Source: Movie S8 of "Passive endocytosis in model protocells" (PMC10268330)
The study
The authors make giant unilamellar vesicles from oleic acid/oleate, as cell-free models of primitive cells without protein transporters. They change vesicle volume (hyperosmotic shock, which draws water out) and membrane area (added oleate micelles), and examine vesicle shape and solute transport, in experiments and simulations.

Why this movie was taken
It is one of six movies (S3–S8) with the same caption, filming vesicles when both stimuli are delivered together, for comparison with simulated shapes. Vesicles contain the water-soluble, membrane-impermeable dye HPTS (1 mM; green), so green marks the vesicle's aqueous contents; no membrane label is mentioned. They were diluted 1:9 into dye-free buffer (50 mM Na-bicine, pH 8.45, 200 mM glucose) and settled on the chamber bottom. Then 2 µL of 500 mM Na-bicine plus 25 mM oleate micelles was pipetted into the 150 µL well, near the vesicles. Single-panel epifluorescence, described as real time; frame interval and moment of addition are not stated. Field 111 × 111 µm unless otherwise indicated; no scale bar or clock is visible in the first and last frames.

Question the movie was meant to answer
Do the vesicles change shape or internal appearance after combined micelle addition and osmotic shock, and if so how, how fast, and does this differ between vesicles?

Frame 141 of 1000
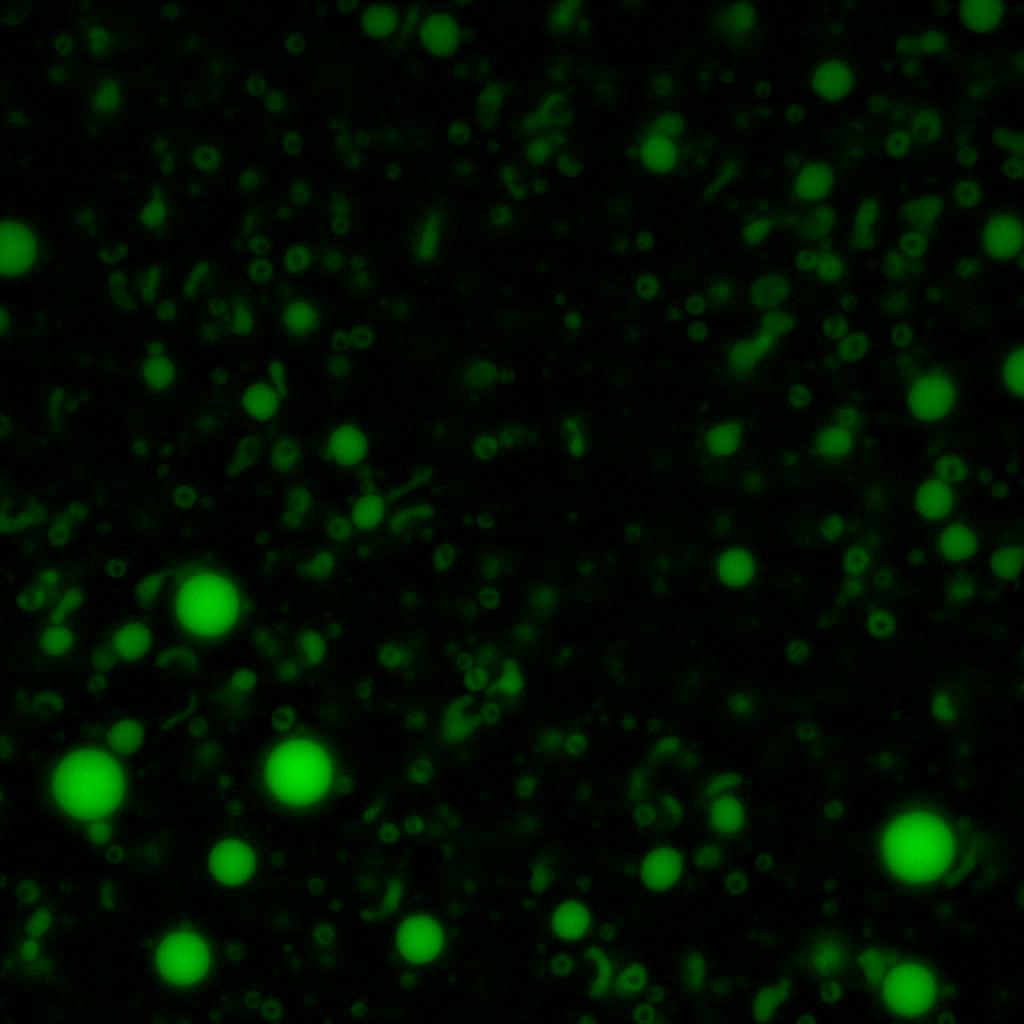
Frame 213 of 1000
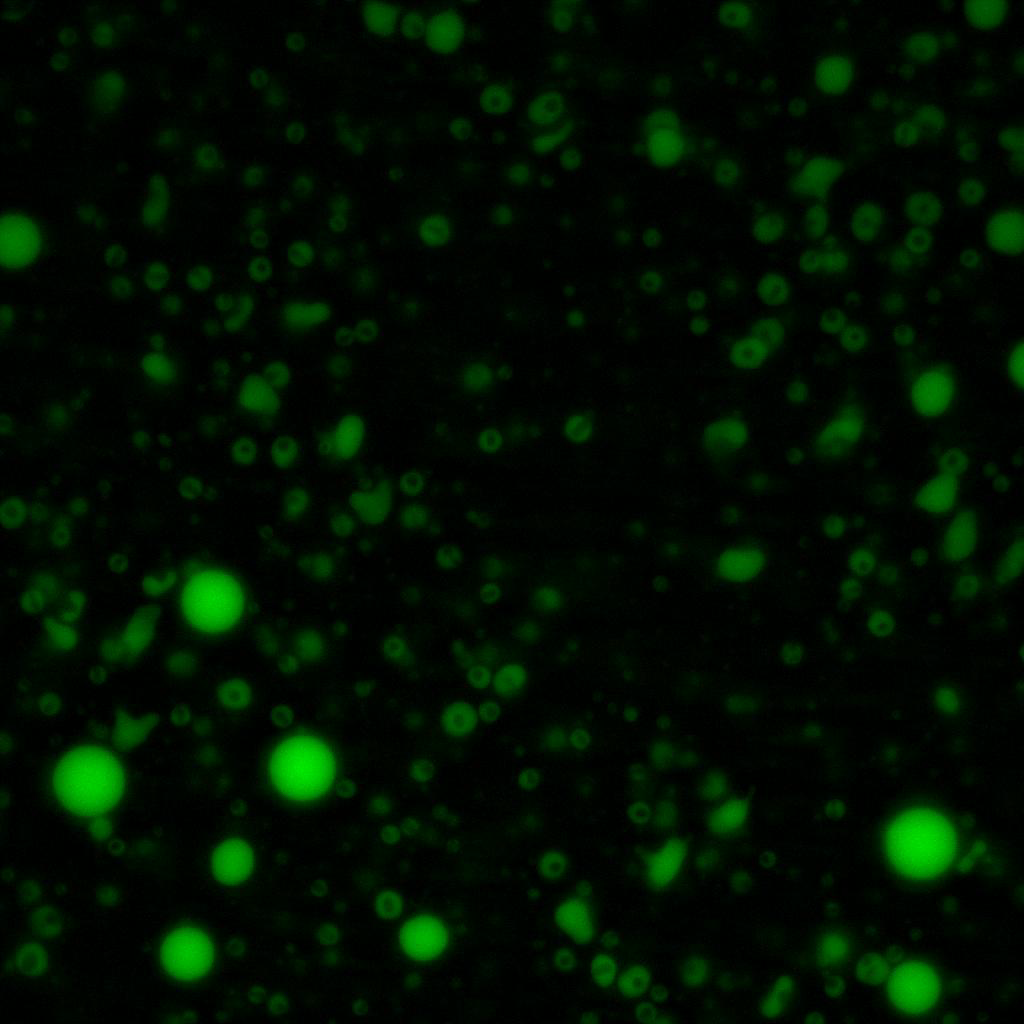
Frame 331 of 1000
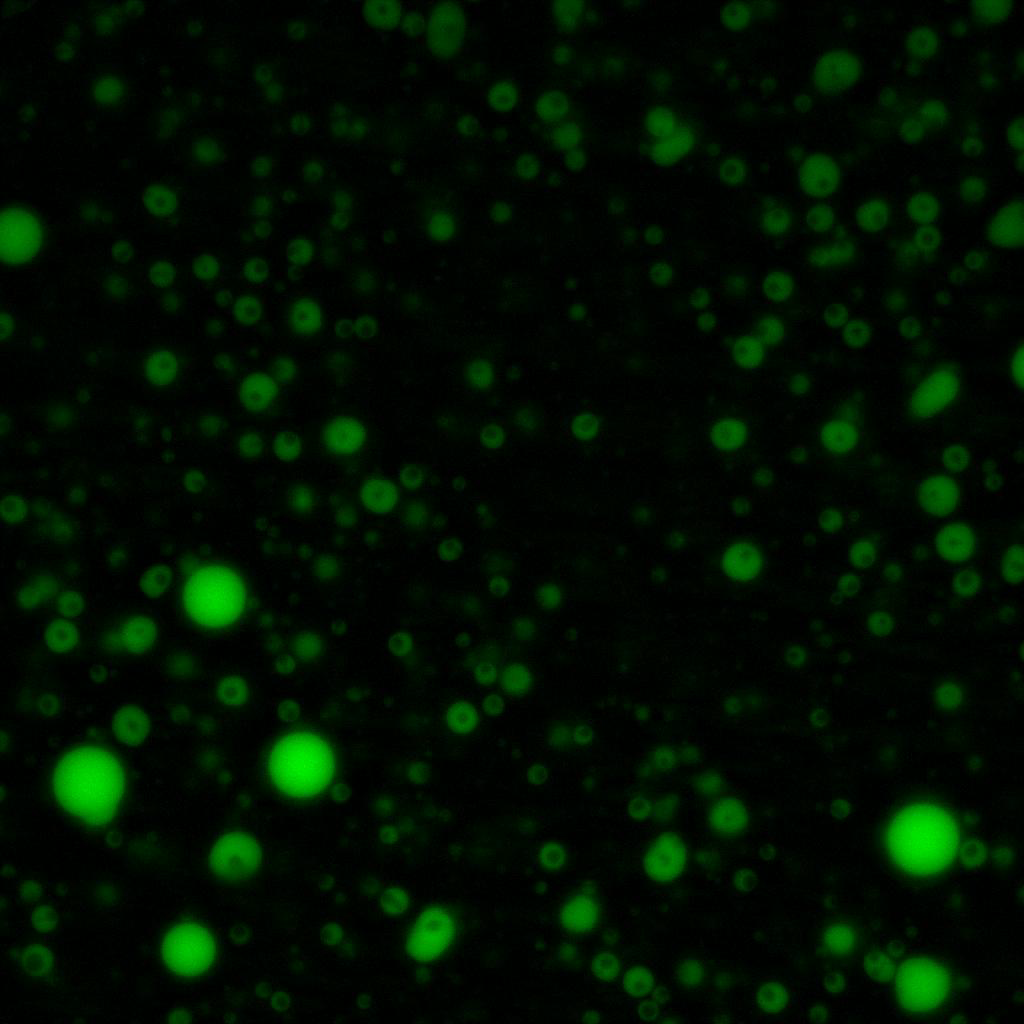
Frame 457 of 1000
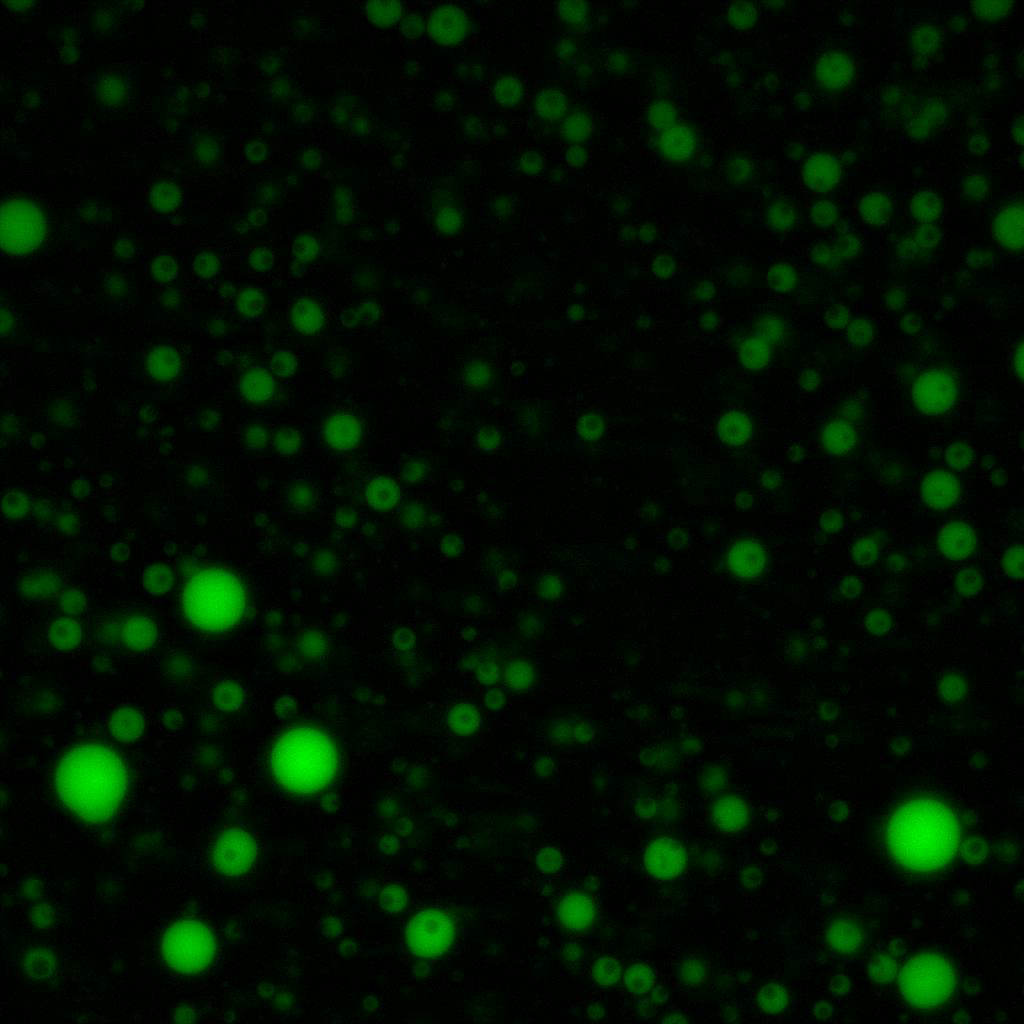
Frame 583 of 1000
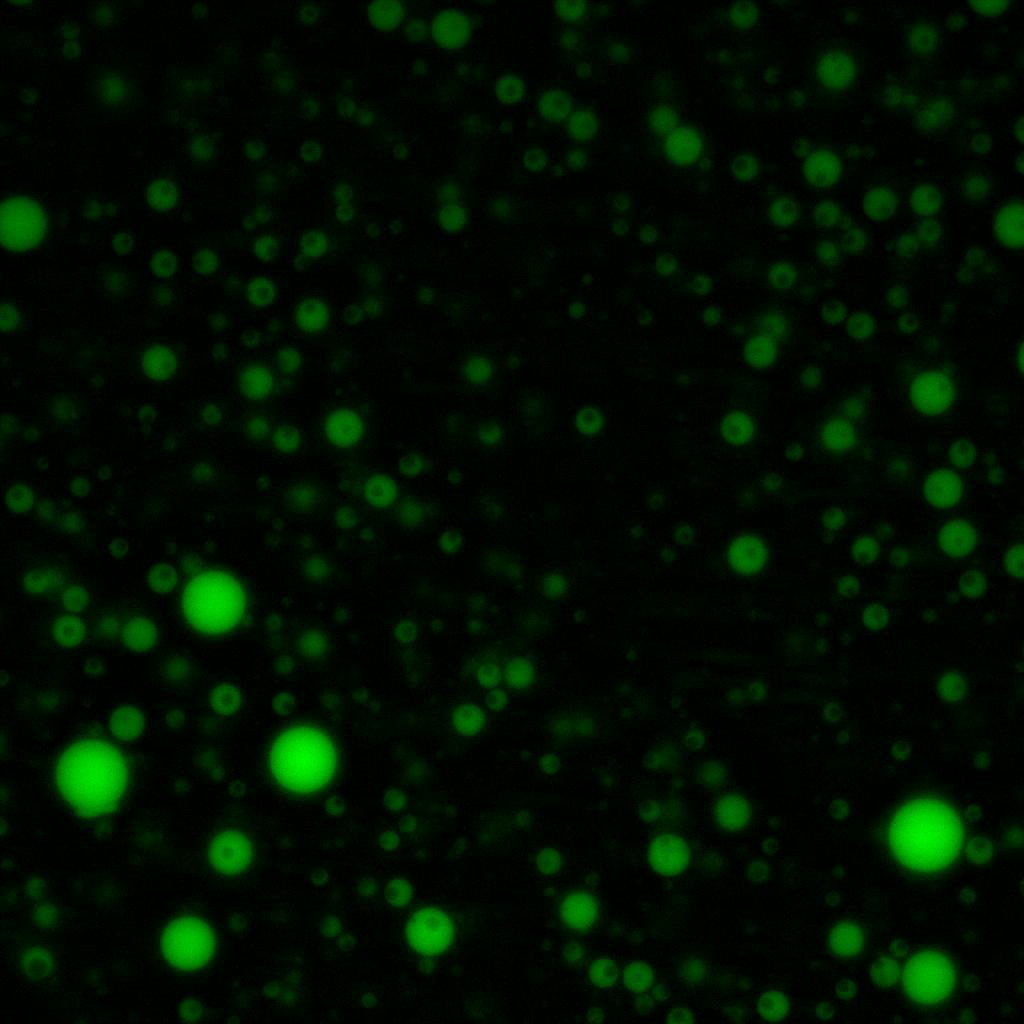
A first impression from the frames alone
Spare membrane seems to disappear: strongly flattened shapes end as nearly full spheres with only a small compartment. Seen: both vesicles pass through pointed or concave shapes, or broad dim discs, that imply large excess area. They then become round bodies no wider than at the start with a small dim spot. By eye on the contact sheets, the body below the giants ends roughly a tenth narrower than at frame 1, and its spot is about a third of its width. Geometry (inference): shrinking the outer sphere that much removes about a fifth of its area, and an inner sphere of that relative size returns only about a tenth. The visible final area is therefore no larger than the initial area, although micelles should have added membrane. Either lumens refill after a transient osmotic pulse, or membrane is hidden in unresolved tubules, stacked folds or undersized spots, or lipid leaves again. The notes say added oleate prevents return to filled spheres. This budget does not yet require net growth.

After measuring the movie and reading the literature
Folded vesicles mostly keep their membrane
Most fatty-acid vesicles that look strongly flattened and then end as spheres with a small dark compartment show no clear loss of membrane, because a compartment one third as wide as its host can hold the spare area; two vesicles do shrink somewhat afterwards.

Missing test first: without a membrane label the area of a flattened vesicle cannot be measured, so disappearance at the moment of closure is judged only indirectly.

The vesicles do what the first reader saw. V1, below the giants, becomes pointed, then a tilted bowl, then round with a dim spot. V2, beside the lower-left giant, sprouts two horns, spreads into a dim disc and rounds up with a central spot (2, 3, 9, 10).

I fitted each vesicle as a dye-filled sphere holding a dye-free sphere, blurred by the microscope; simulated vesicles were recovered to about 0.01 in relative compartment size (11). The reader's arithmetic is right for V1: visible area ends at 0.92-0.95 of frame 1. It fails for V2, which ends at 1.10-1.12 (7, 41). Among 16 transforming vesicles, eight end below 1 and eight above, from 0.84 to 1.23 (20).

Measured from the last round frame, 12 of 14 vesicles have no less area at the end (38). This is weaker than it sounds: five giants and other unfolded vesicles also rise 0-11% in the same test (40). It rules out losses above about a tenth in most vesicles, not small ones, and it does not show growth.

Geometry removes most of the puzzle. A compartment one third of its host's radius gives a reduced volume near 0.82. Opened out, that membrane would make a disc less than half as thick as wide and 1.3 times wider than the final sphere (15). Eleven of 13 vesicles here, and four of five in S4, stay inside the limit set by their own final shape (31). V1 widened only 1.10 times.

Several results go the other way. Two vesicles here exceed that limit. One of them, 250,414, shrinks by about a quarter in total visible area after its spot closes and loses a fifth of its dye, though it also drifts out of focus (41, 44). V1 falls after closure too, from about 0.99 at frame 433 to 0.90 at 577, with dye loss (6, 24). One S4 vesicle ends at 0.88, against 16 at 1.04 or more (20). Late leakage or shedding in a few vesicles is therefore possible. Refilling and hidden tubules are untested.

The source paper reports the shape sequence, shows it in Fig. 5D and E (28), and bounds growth at two-fold from one worked example (42). The nearest paper opened, PMC10859933, already uses the same balance of mother and bud area (39). What is left is a budget for this movie, not a new process. A general disappearance of membrane is not supported.

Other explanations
1. Lipid or membrane leaves some vesicles after closure: about 25% for V1 and 250,414, under 10% as a general rule. For: late decline of area and dye in these two (6, 24, 44). Against: 2 of 14 only; 250,414 is going out of focus; much of V1's fall (to 0.87-0.91) precedes any spot (24, 38); no shedding event seen.
2. Lumens refill after a transient local pulse: about 40% as a contributor. For: calculated final addition is only about 6 mM bicine; V2's lumen is 0.94-1.01 of start in mid and late bins (7). Against: V1's lumen stays 0.72-0.77. Brightness drift prevents a dye test.
3. Membrane hidden in outward tubules or unfitted compartments: about 30% as a contributor. For: dim stalks on V1 at 255-279 widening into cones (9), filaments and several final spots on V6 (8). Against: no membrane signal; not needed for most vesicles.
4. Focus, blur or fit artefact: about 40% as a contributor to the deficits. For: controls drift -6 to +11% (24, 40), blur rises in 250,414. Against: V1's 14-18% outer-area fall exceeds control drift.
5. Spot undersized by eye: true in simulation (11), but the reader's V1 estimate matched the fit.

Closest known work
Nearest opened: PMC10859933 (Sambre, Ho, Parikh 2024; passages, 32 and 39). Phospholipid GUVs under hypertonic shock form internal buds; same balance R0^2 = R^2 + n r^2, mother shrinks as buds take area, some buds resorb later. Differs: phospholipid, no micelles, many buds, larger vesicles.
PMC10268330 (source, opened): same vesicles and shapes; only a bound on area growth.
PMC8785185 (opened in passages, 33): osmotic cycle forms disconnected daughters in DOPC GUVs; no single-compartment budget in what I read.
PMC12550850 (abstract only, 30): deflated adhered GUVs. PMC11638963 (abstract opening only, 34): protocell budding.
Chen & Szostak 2004 and Zhu & Szostak 2009, cited in the SI, not found or opened.
Left as new: only a per-vesicle budget for this movie, and an unproven late shrinkage in two vesicles.

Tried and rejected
Dye as a volume measure: rejected, unchanged giants brighten about 20% without volume change (7). Sphere fits during deformation: rejected, blur hits its limit and area spikes are meaningless (24). Vesicle 350,521: unstable, 0.98-1.55 depending on spot number (20). S3 and S6 one-spot fits: gain too small for area claims (18, 38). Pre-folding tubule reservoir (Apre/A0 0.90-0.98 in 13 of 14, 38): not kept, because controls give 0.94-1.02 (40). My earlier count 'five at or above 1.10' was wrong; it is four.

